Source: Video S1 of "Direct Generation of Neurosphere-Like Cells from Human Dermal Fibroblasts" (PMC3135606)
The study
The authors permeabilise human dermal fibroblasts, taken from skin left over after surgery, with streptolysin-O, load them with a whole-cell extract of a human neural stem cell line, and test whether this moves them towards a neural stem cell-like state.

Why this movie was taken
It is the live record of the basic procedure. By the protocol, fibroblasts are loaded with extract for 1 h, plated in serum-containing resealing medium with calcium for 2 h, then kept in the B27 and growth-factor medium used for neural stem cells. The extract is probably from the v-myc-immortalised line HB1.F3, used in most experiments; the caption does not say. Single panel, greyscale transmitted light with a relief-like shading, no fluorescent marker. One image every 10 min for 72 h (Olympus IX81). No clock or scale bar is printed, and the delay between treatment and the first image is not stated. The uneven brightness across the field is already there in the first frame. The file repeats images: 1680 frames.

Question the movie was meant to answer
How do the shape, attachment, movement and grouping of the treated fibroblasts change, if at all, over three days in this medium?

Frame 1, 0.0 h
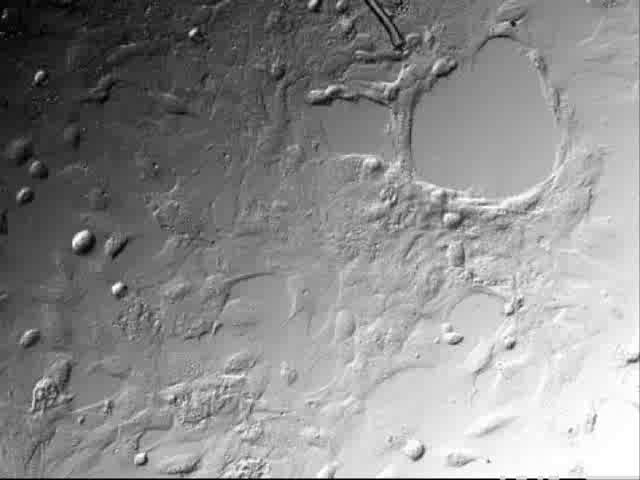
Human dermal fibroblasts normally live flat: integrin adhesions anchor them to matrix they largely secrete themselves, and actomyosin stress fibres pull against those anchors. Here streptolysin-O has bound membrane cholesterol and opened pores large enough for proteins from the neural stem cell extract to enter. Calcium then triggers membrane repair, trapping what got in. The B27 and growth-factor medium also takes away serum, a source of adhesion proteins and of lipids that stimulate Rho-driven contractility. The movie asks whether cells treated this way keep their fibroblast habit; with no control alongside, it cannot by itself separate extract from permeabilisation or medium.

At the start most cells are attached and still fibroblast-like, spread so thinly that they merge into a nearly continuous sheet, with some spindle-shaped cells at its sparser margins. The sheet is probably under tension: cells bordering the large cell-free gap form a thick, smoothly curved rim, and smaller gaps also have concave edges, as expected where contractile cells pull between anchor points. Scattered round cells are poorly attached; they could be unspread, dividing, or dying after pore damage, and one frame cannot distinguish these. Coarsely granular patches may be stressed cells or debris. No free-standing spheres of cells are evident yet.

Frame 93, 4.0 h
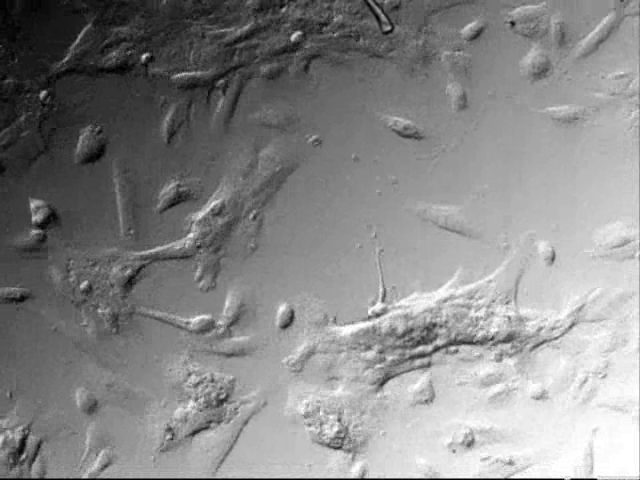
The fibroblast sheet is tearing itself apart and gathering into thick cords and clumps, which supports the earlier inference that it was under tension. The failure is abrupt: within the first 10-minute step the large gap roughly quadruples in area as its lower rim bunches into a dense band, and by 0.5 h a second tear has opened beside it. Later steps come as links fail: a long strand to the upper sheet is gone by 2 h, and the band's lower limb lets go between 2.6 and 3.4 h.

Retraction this quick points to stored actomyosin pull released as substrate adhesions fail, rather than to crawling or division. Cells stay joined to one another, probably through cadherins and shared matrix, so they move as a mass. A broad foot on the band thins to a fine tether, as when a trailing attachment resists retraction.

Many single cells, spindle-shaped or shortened, now lie on the bared substrate, left behind or newly migrated. The clumps are irregular and still anchored, so they are not yet spheres, and grouping alone does not show neural identity.

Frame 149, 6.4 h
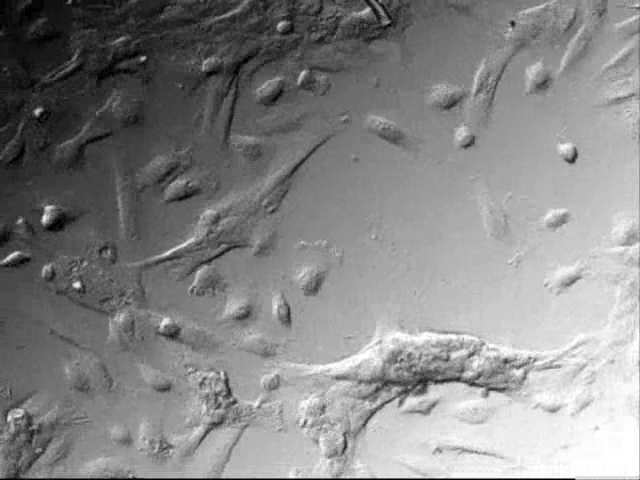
The main fibroblast band keeps contracting and loses its anchors one by one, which supports stored tension working against failing adhesions. Its fine tether parts between 4.3 and 4.8 h and the stub shortens into the band. The larger upper corner stretches thin by 5.5 h and has released by 6.0 h. The free edge then changes from concave to bowed outward as the mass draws back. By 6.4 h the band is a thicker cable held by tapered ends and a leg to the granular clump below, so tension probably now runs along those remaining attachments.

The mass beside it also reorganises: it loses side branches and draws out into a long spindle. The upper sheet loosens at its edge, and more short, oval cells occupy bare substrate. One spindle cell rounds up by about 5.2 h and stays round without visibly dividing, so weak adhesion, mitotic arrest or injury all remain possible. Compaction is advancing, but the aggregates are still anchored cords, not neurosphere-like.

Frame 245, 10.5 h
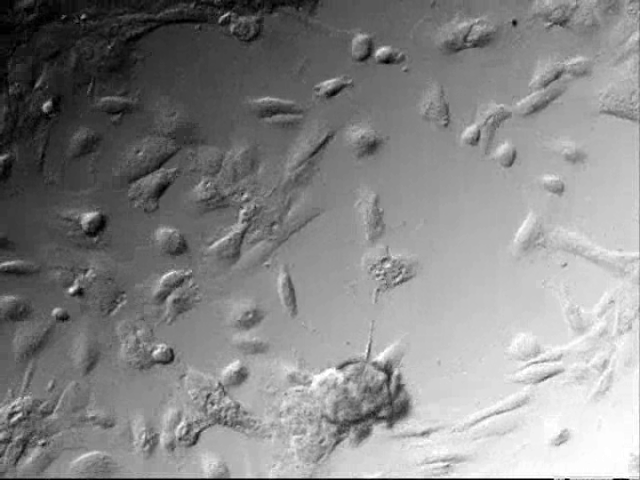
The main fibroblast band has lost its far-side anchors and collapsed into a compact, rounded clump, the clearest aggregate so far. It stays stretched until 9.8 h, then shortens within about 20 minutes, by 10.2 h, toward its remaining leg and the granular clump, leaving elongated cells along its former path. A slow hold followed by sudden collapse fits stored actomyosin tension released when the last opposing adhesions fail; cell-cell adhesion probably keeps the mass together. It is still attached on one side, so it is not a free sphere.

Cells are also leaving the aggregates. A granular, vacuolated cell works its way out of the band from about 7.7 h, grips the substrate and trails a stalk. The collapse draws that stalk very thin, and by 10.4 h it has broken in the middle, leaving a stub on each side. The neighbouring spindle mass loosens into flatter cells, so compaction is not uniform, as my last note implied. The upper sheet's hanging strand snaps between 8.2 and 8.4 h and its free end is gone by 8.6 h, leaving a thick, arched rim.

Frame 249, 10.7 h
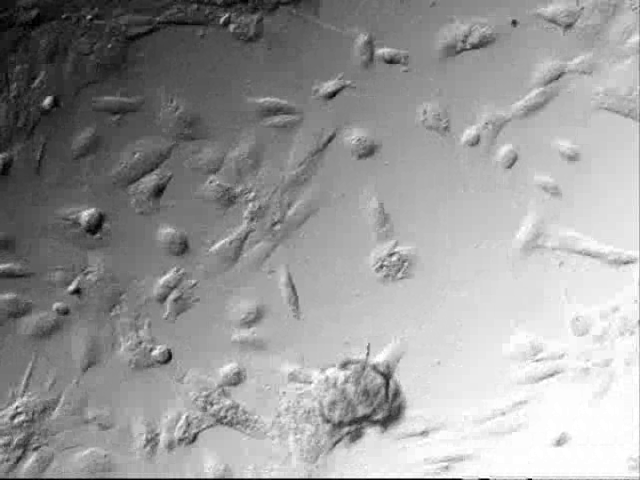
The broken stalk between the granular cell and the main clump is retracting. Its trailing piece is gone from the cell and the stub on the clump is about half as long, so both ends recoiled or were resorbed, as a stretched membrane and actin tether does once it parts. Freed from that pull, the cell draws in its broad margin, becomes more compact and lies closer to the spindle cell ahead of it. It has not visibly spread or divided.

The main clump barely changes and keeps its side attachment, so its fast collapse is over. Several single cells shift or change shape, and a short branched cell now links end to end with its elongated neighbours, probably through ordinary crawling and contact. The field brightens by about 14% in this step, but the cells change no more than in the steps around it, so these are normal 10-minute movements; the brightening hides thin cells in the brightest region, so their fading is not evidence of detachment.

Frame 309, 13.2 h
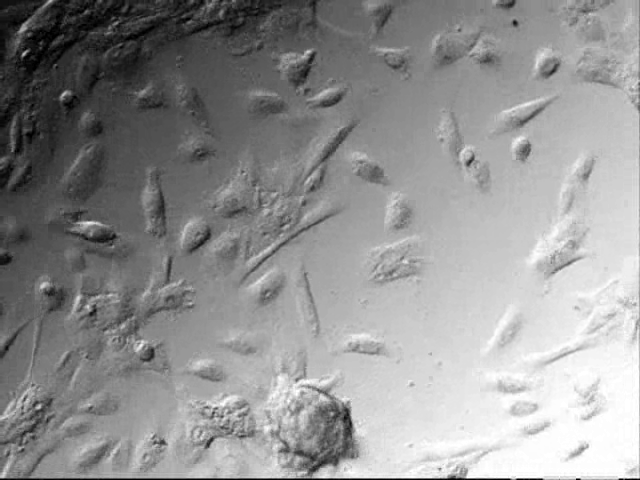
The main aggregate rounds into a compact, nearly spherical mass, largely in one step, while shedding single cells. A pointed limb stretches from it at 12.4 h; by 12.6 h the limb has let go, a spindle cell lies free beside it, probably the cell that formed it, and the mass has snapped round. Loss of an opposing anchor therefore seems to set off the rounding, with surface contraction and cell-cell adhesion probably supplying the force. The mass also moves toward the neighbouring granular clump as its rough apron shrinks, and by about 12 h the leg joining them has drawn apart to leave a narrow gap. A flattened cell still holds its upper edge, so this is not a free sphere, nor proof of neural identity.

The earlier escapee now spreads into a broad, flat cell, and several rounded cells also flatten and elongate. These were therefore viable and regaining substrate adhesion, despite the permeabilisation. Another cell rounds sharply at about 11.6 h and then puts out ragged protrusions without dividing. Elsewhere, a long-tailed cell releases its rear between 11.5 and 11.9 h and shortens, while a chain of cells breaks up. No division is clear.

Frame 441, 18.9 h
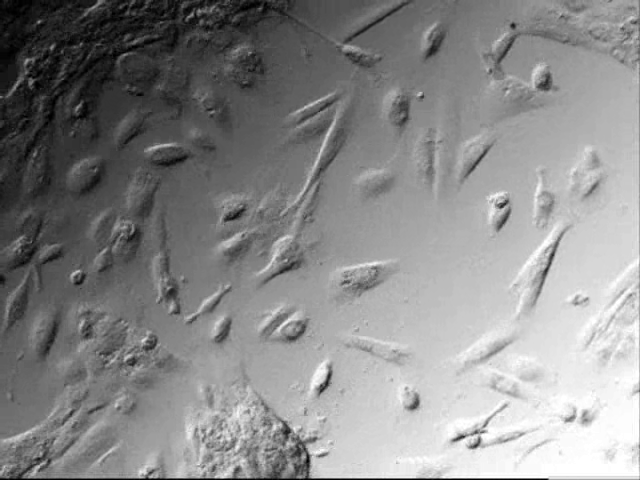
The main aggregate is fusing with its granular neighbour and settling back onto the substrate, so the rounding in my last note was temporary. The gap between them closes by 14.2 h; the boundary then blurs, and by 18.9 h they form one broad mass with a pulled-up peak and flattened margin. The flat cell that held its upper edge lets go by about 16 h, so the mass sheds a cell even as it merges. Renewed cell-cell contact and adhesion to the substrate probably now outweigh surface contraction, though the mass partly leaves view.

The single cells remain motile and fibroblast-like. One stretches away from the upper sheet on a straight, taut tether that holds throughout. A long central spindle thins by 16.1 h and comes apart: a lower piece is separate by 16.5 h, and just before 17.0 h its other end breaks and the middle body thickens at once. Without rounding beforehand, overlapping cells parting and recoiling is likelier than division. Another spindle collapses to a compact body between 14.8 and 15.1 h, while cells at the far side elongate and align end to end. The oval pair now touching near the aggregate is the shed flat cell and a neighbour that was separate at 17.0 h, so it reflects an encounter, not division.

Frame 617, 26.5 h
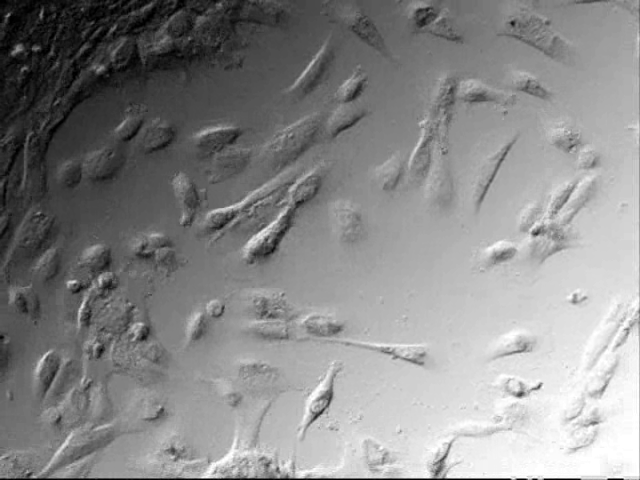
The merged aggregate is losing cells to the substrate even as it draws out of view. The pulled-up peak of my last note was the start of this exit: it lengthens into a broad column by 21.4 h, then spreads a wide foot by 23.9 h. By 26.5 h flattened cell bodies lie ahead of a narrowing stalk. Crawling, adhering cells probably resist the retreating mass, as the earlier escapee did.

Tension still reshapes the sheets. The upper sheet's tether is gone by 21.4 h, and its loose margin gathers into a smooth, concave rim by 25.2 h; the opposite sheet withdraws, leaving single cells.

Free fibroblasts meet and regroup into flat bundles and chains rather than spheres. One long spindle lets go after 20.1 h and shortens into a radiating cluster. Another draws out a thin process, more likely a trailing tail than a neurite. A small spindle rounds up by 25.2 h without visibly dividing, so detachment or injury is possible.

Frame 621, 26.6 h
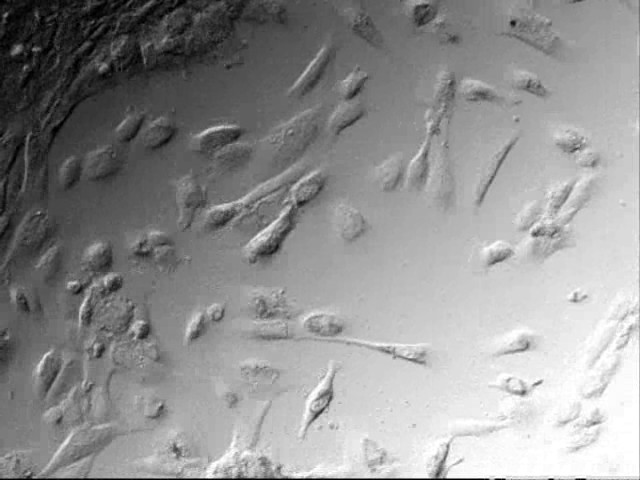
The treated cells are essentially in a steady state over this single recording step, with no new collapse, division or aggregate. Adhesion and tension therefore seem close to balance for the moment. The long-tailed fibroblast keeps its straight process at full length, and the upper sheet keeps its concave rim. Free bundles and chains hold together too, unlike the sudden releases seen when anchors failed earlier.

Small crawling movements continue. A short spindle cell shifts up beside a small round cell, probably a chance contact rather than division, since they were already two cells. A small cell above the flat bundles becomes more angular.

The stalk from the retreating aggregate now appears to stop short of the flattened cell bodies ahead, which could mean their link is parting. However, thin cell margins fade across the field at once, probably through video compression, so retraction of the foot is not established.

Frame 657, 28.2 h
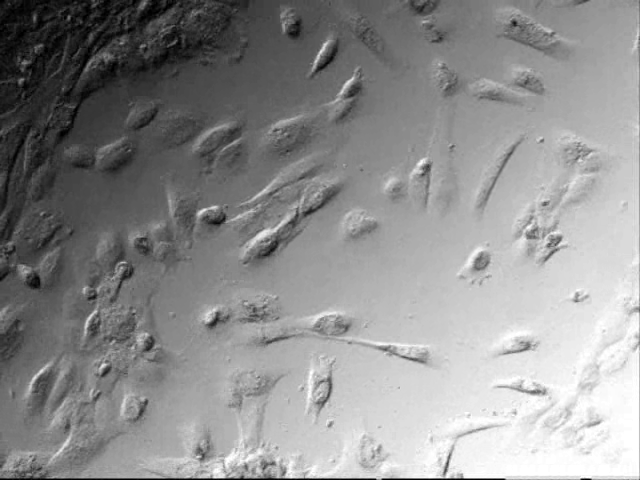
The free fibroblasts are crawling by repeated adhesion, stretching and release, so the balance of my last note was brief. A spindle cell in the upper bundle loses its link to the granular cell above it by 27.2 h, and its long process then draws into a compact body. Near the long-tailed fibroblast, a spindle closes up with its small round neighbour, trails a fine thread by 27.9 h, and is one compact body by 28.2 h. A straight spindle near the upper sheet shortens in that same step, and the blunt end of the central bundle pulls in. Rear adhesions probably fail and actomyosin recoils.

One cell rounds up by 27.4 h, then puts out short protrusions without dividing, so rounding here is reversible rather than necessarily mitotic or fatal. The retreating aggregate's stalk still joins a flattened cell body, clear again at 26.9 h, so the parting I suggested was compression. No spheres form.

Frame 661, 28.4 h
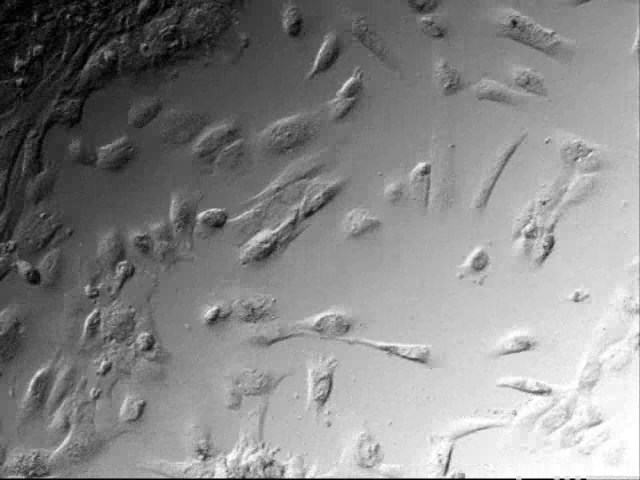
The treated cells mostly hold their positions over this step but remodel somewhat more than in the steps around it. The long-tailed fibroblast stays stretched, the central bundle stays linked and the upper sheet keeps its rim, so their anchors still balance contractile pull.

Beside the rounded cell at the end of the central bundle, an upright cell draws in its thin pointed process and becomes blunter, probably as a weak adhesion releases. In the granular cluster on the far side of the gap, a cell loses its side projections and lies closer along its neighbours. A short spindle near the opposite sheet becomes smoother and plumper, its tip still close to the sheet's edge. The illumination also drops by about 5% here, so a slightly longer recording gap is possible.

The retreating aggregate's stalk now shows one clear strand instead of two; a partial release is possible, but compression also blurs thin margins and the pale cell near the upper sheet, so neither loss is secure. No division or sphere is evident.

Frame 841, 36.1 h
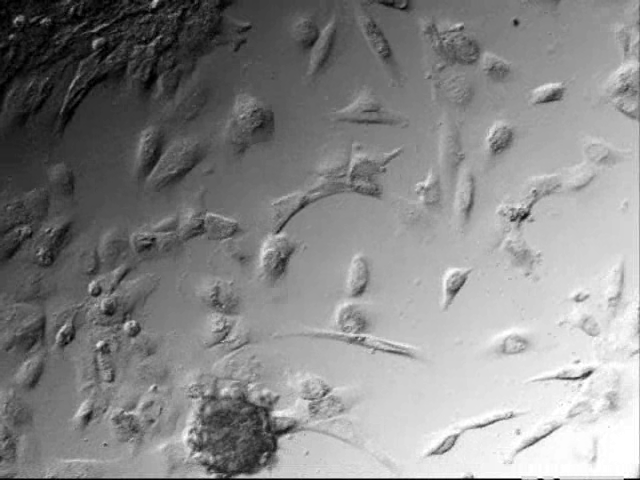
The aggregate is coming back toward the flattened cells it had been shedding, so "retreating" no longer fits. Its stalk broadens and shortens until about 30.9 h, then the mass rises into view, is dark and rounded by about 33.5 h, and by 36.1 h is compact, nearly round and too thick to see through, with rounded cells bulging from its surface. Its upper edge never left view, so this is the same mass. Traction through the stalk, with tension lost on its hidden far side, could explain the return; cell-cell adhesion and cortical contraction probably round it. It is the most sphere-like mass yet, but a fan-shaped process still anchors its side, and skin fibroblasts form such spheroids without neural extract [PMC5511858].

Free cells stay mobile. The long-tailed fibroblast parts from the granular cell group by about 33.5 h. The upper bundle narrows to a neck, and its end cell snaps free between 33.7 and 34.0 h without prior rounding, so this is not division; by about 35 h their tips touch again. The protruding round cell respreads, confirming that it was viable. Meanwhile, the upper sheet's rim frays into separate spindle cells.

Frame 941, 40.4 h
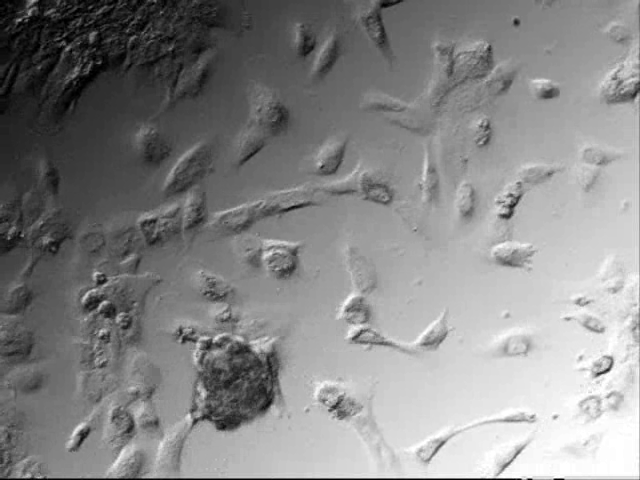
The rounded aggregate is losing substrate anchors one after another but is still tethered, so it is more sphere-like without yet being free. Its fan-shaped process thins to a cord by 37.6 h and parts at about 38.6 h, leaving flattened cells behind. A pointed stalk on its far side, visible from about 37.2 h, gives way between 39.9 and 40.1 h. A separate contact with an elongated cell still holds at 40.4 h. The mass drifts toward the open substrate, fastest as the far-side stalk fails, so the balance of pull between its remaining contacts has probably shifted. Cortical contraction and cell-cell adhesion probably keep it compact.

Free fibroblasts are also rewiring into chains. The arched bundle stays a short gap away from the neighbouring chain until about 39.4 h, then joins it and lets go of the granular cell beneath it in the same step, straightening into a cable as expected under tension. A separate spindle shortens and rounds by 39.0 h, then elongates and links with the long-tailed fibroblast by 39.7 h; that fibroblast next draws in its opposite tail. These links arise by encounter, not division, and give no evidence of neurites.

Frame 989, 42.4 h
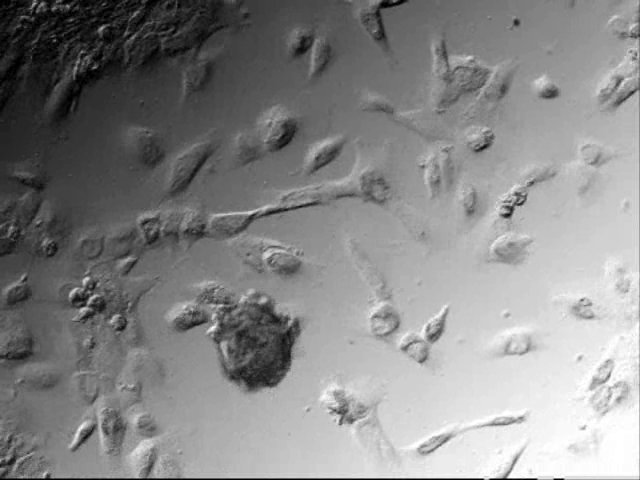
The rounded aggregate has broken its far-side tether, and the remaining contacts are reeling it in. The stalk to the elongated cell parts by 40.7 h, and that cell withdraws by 41.1 h. Fine strands then project from the trailing edge, clearest at 42.1 h; they look like retraction fibres, thin membrane threads still stuck to the substrate. By 42.4 h they are gone and the mass has made its largest step toward the two granular cells on its opposite side. One of these has only now joined it closely, so the mass is gaining cell contacts as it loses substrate anchors. It is not a free sphere.

Free fibroblasts shorten too. The long link joining the long-tailed fibroblast's chain contracts from 40.7 h, leaving compact cells close together. A broad flat cell near the upper bundle draws in its margin, while another cell rounds beside its neighbour by 41.8 h, without visibly dividing. The arched cable stays taut and now runs directly into the next chain, so tension spans both.

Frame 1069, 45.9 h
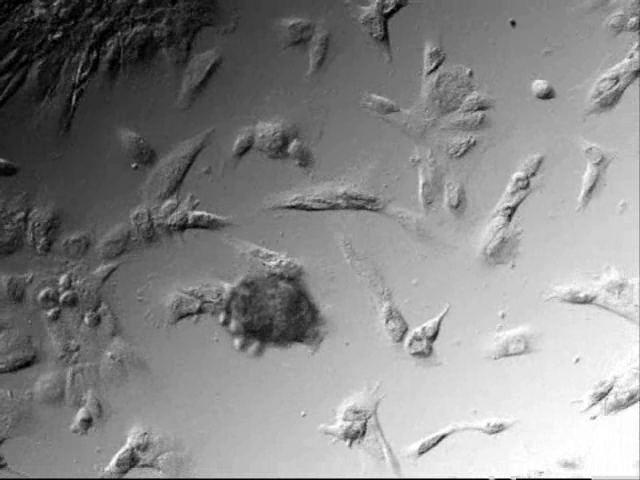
The rounded aggregate is docking onto another granular fibroblast, gaining a second attached side rather than becoming a free sphere. It moves toward that cell, bridges the gap with a surface protrusion at about 44.2 h and is in broad contact by 44.7 h, then slows. Meanwhile the rounded cells bulging from it shift from its upper and near sides to its underside, so the mass may be rolling as its contacts pull unevenly, though surface cells could instead be crawling. A thin, flattened margin on its opposite side suggests renewed spreading.

The taut cable fails: its middle narrows from 44.2 h to a thread at 45.3 h, and by 45.9 h two tapered ends lie well apart, consistent with recoil under tension. Its rounded end cell had already elongated into the bundle.

Free fibroblasts keep regrouping: a spindle joins the round cell pair by 43.0 h, a round cell is drawn into the upper bundle by 44.7 h, and the rounded cell ending the central bundle elongates by 44.2 h. No division is evident.

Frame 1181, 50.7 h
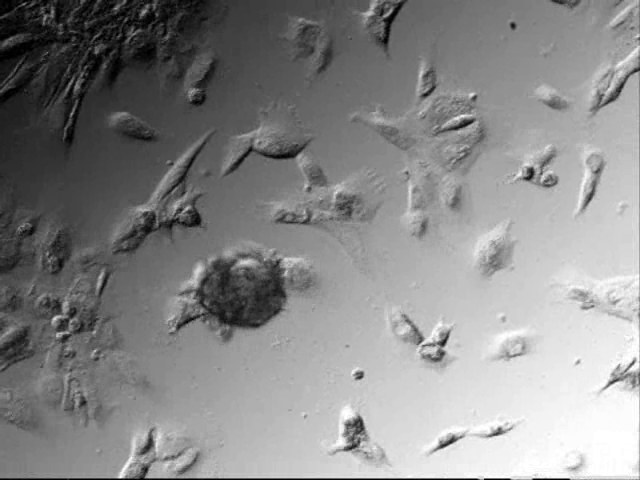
The rounded aggregate repeats the slow-load, sudden-release cycle. Its flattened far edge, the renewed spreading of my last note, holds and draws the mass slowly toward open substrate until about 49.3 h. By 49.5 h that edge has let go, and the mass has recoiled and rounded up; it keeps moving against its granular side cell until 50.7 h. Adhesion failure with actomyosin recoil fits this speed. The recoil exposes the granular fibroblast on which the mass had docked, lying thin and spread where the mass had overlapped it; the aggregate is still anchored to it and the side cell, not a free sphere.

Free fibroblasts meanwhile flatten. The central bundle splays from 46.7 h into broad cells, briefly bridging to the cell pair below before that link parts by about 49.9 h. The lower cell of the arched trio elongates to meet it. An upright chain stretches, then splits in one step at about 50.1 h into a lobed cluster and a flat cell, consistent with recoil. An isolated round cell respreads undivided by 48.3 h, showing viability. Shape remains fibroblast-like.

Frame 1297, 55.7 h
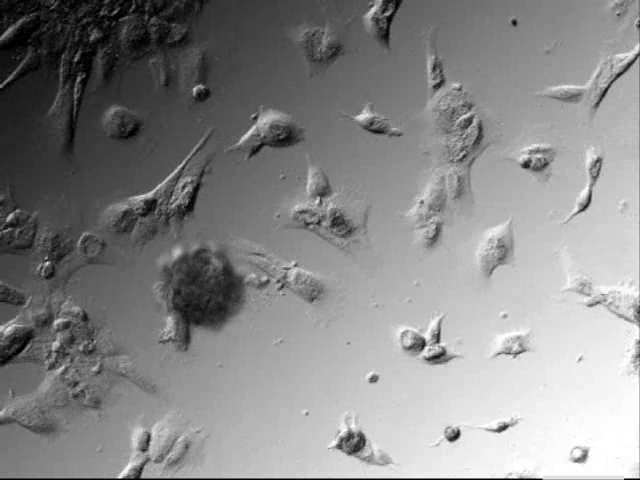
The rounded aggregate is probably lifting off the substrate while two attached cells keep it anchored. Its margin blurs by 51.5 h while neighbouring flat cells stay sharp, suggesting that much of the mass has risen above their focal plane. It drifts away from the granular fibroblast it had docked onto, which holds its place with the same body and tail as before and is joined to it by lengthening, beaded strands. That cell is therefore a neighbour left behind, not one emerging from the mass. The cell beneath swings round and straightens into a stalk by 54.0 h, probably aligned by the mass's pull. The aggregate is more sphere-like, but tethered.

Free fibroblasts again trade contacts. The arched cell parts from the one below it by 51.5 h; that cell rounds, then re-elongates undivided, while the arched cell slowly draws in its ruffled margin. A flat cell leaves the upper group and shortens into an isolated spindle by 54.0 h; an oval cell elongates and joins the far chain by 52.4 h. One cell of a linked pair rounds by 54.9 h, its fate undetermined.

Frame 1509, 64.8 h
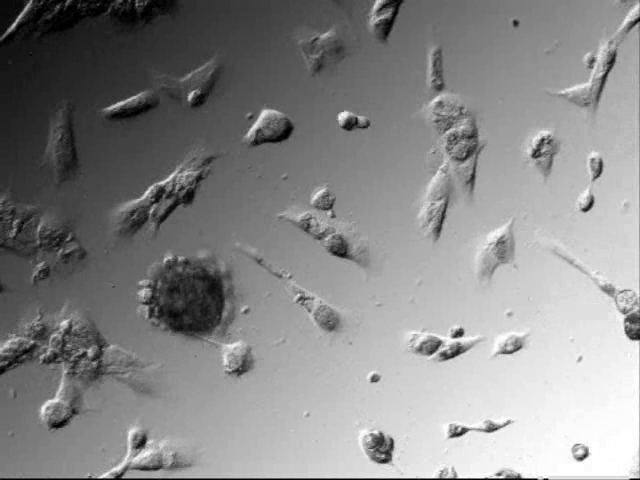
The rounded aggregate has lost another anchor, and one thin thread is now its only clear attachment. The beaded strands to the granular cell part by 58.7 h; that cell then narrows into a small body with a long trailing process, more likely stretched residue of its spreading than a neurite. The stalk cell beneath shortens into a rough clump by 61.7 h, respreads on the other side by 63.3 h, then rounds at the end of a drawn-out tether. It probably crawls off while cortical tension keeps the mass compact. Rounded cells bulging from the aggregate come into sharper focus, so it has not simply kept lifting off, as I suggested.

The upper sheet withdraws almost out of view. One cell resists on a fine tether that holds until 60.7 h, snaps by 60.9 h with both ends recoiling, and the cell then re-elongates, the familiar release.

The rounded cell of the linked pair re-elongates undivided. A small upper spindle rounds and becomes two-lobed; its unequal lobes could reflect blebbing, injury or division.

